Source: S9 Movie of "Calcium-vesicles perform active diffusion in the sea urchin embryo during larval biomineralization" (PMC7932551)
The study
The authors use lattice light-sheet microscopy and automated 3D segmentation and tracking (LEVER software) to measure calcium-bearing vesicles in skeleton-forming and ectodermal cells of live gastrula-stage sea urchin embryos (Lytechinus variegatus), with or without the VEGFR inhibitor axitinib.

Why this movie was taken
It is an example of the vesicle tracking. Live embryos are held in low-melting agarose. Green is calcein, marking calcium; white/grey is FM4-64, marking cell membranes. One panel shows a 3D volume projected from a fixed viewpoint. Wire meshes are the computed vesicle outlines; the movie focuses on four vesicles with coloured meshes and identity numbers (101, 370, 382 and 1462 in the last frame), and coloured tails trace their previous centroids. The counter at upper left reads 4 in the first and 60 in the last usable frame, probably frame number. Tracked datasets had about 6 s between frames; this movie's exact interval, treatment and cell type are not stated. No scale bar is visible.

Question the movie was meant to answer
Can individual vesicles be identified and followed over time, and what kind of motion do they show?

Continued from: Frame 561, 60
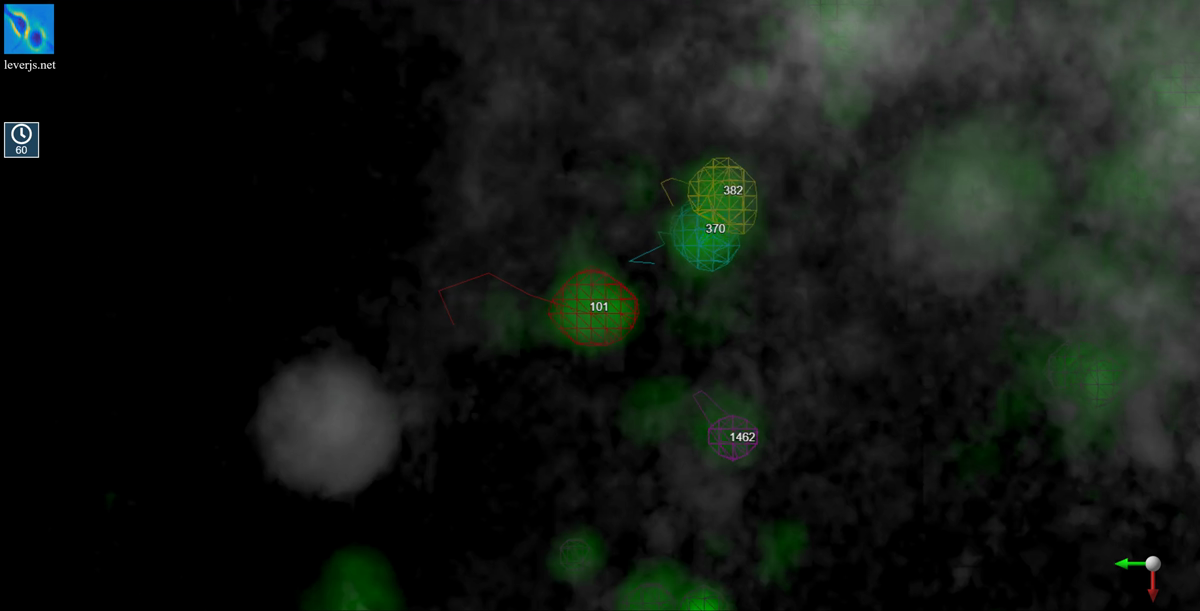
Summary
In other work, sea urchin cells store calcium in vesicles that supply the skeleton. Here calcein-positive vesicles stay mostly discrete while being carried back and forth by what is probably movement of the cell or embryo. After small early shifts they mostly share one direction from about clock 8 to 18, reverse at 19–22, double back by 25, and rock repeatedly until 60. Because neighbours and the large FM4-64-rich body move by unequal amounts, shear, rotation, depth differences or local flow probably contribute.

Individual excursions ride on this drift. Vesicle 101 overlaps 370 at clock 6 and separates by 9, and outruns its neighbours at 16–18. Their gap then grows more than fourfold between 25 and 36 and has roughly halved by 60. Vesicle 382 starts alone, reaches 370 by clock 11 and is mostly seen beside it thereafter. Vesicle 1462 passes over 132 at 11 and is clear of it at 12. Calcein repeatedly dims and recovers, fitting depth change better than calcium release. Neither fusion nor sustained delivery is demonstrated.

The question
Partly. Individual vesicles can be followed over many frames: across clocks 4–60, 101 lacks its number at only three time points (23, 41 and 55) and 370 at one (57), and crossings at 6–9 and 11–12 resolve. Identity is less secure for 382 (unnumbered at 22, 26–27, 34 and 44, doubtful at 42–45 and from 54) and for 1462 (unnumbered at 26, 28–29, 31, 41–44, 46, 50 and 57). For 101 the steps at 8–9 and across its gaps are also uncertain.

The motion looks like shared drift with short, reversing individual excursions (compare 18, 31, 48 and 60). Each projected track is about ten times longer than its net displacement. Vesicles 370 and 1462 step closely together, 101 less so. Relative to 370, 101 shows almost no memory of direction from one step to the next, which fits wandering better than steady transport. In other work, calcium vesicles in skeletogenic cells perform active diffusion, with a diffusion length that falls as the actomyosin network strengthens [PMC10994658]. This movie is compatible with that, but one projected view cannot separate it from passive wandering or brief motor runs. Doing so needs drift-corrected 3D displacements from many vesicles. Cell type and treatment remain unknown.

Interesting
1. Vesicles 370 and 382 begin well apart, yet usually lie together from about clock 15. This could be docking, a tether or shared flow. Confidence is low because 382's identity is doubtful. Their 3D separation, compared with random neighbours and after cytoskeletal disruption, would test it.

2. The large FM4-64-rich body repeatedly gains and loses a calcein cap (lost at 16, back by 20, clear at 48, absent at 60). It is only about two and a half times as wide as a vesicle, whereas a rounded cell in another movie of this study is about eight or more times as wide, so a large endocytic compartment or cell fragment fits better than a whole cell. I am fairly confident the view changes, but not of its structure. Rotating the 3D data, endosome markers and electron microscopy could identify it.

3. The large body and 370 end about a third closer than at clock 4, with much of the change during the reversal at 19–22, while 370 and 1462 keep a roughly steady spacing until late. The body and 370 may lie in different cells or flow regions. I am moderately confident of the projected change. Segmenting the membranes and registering each cell separately would test this.

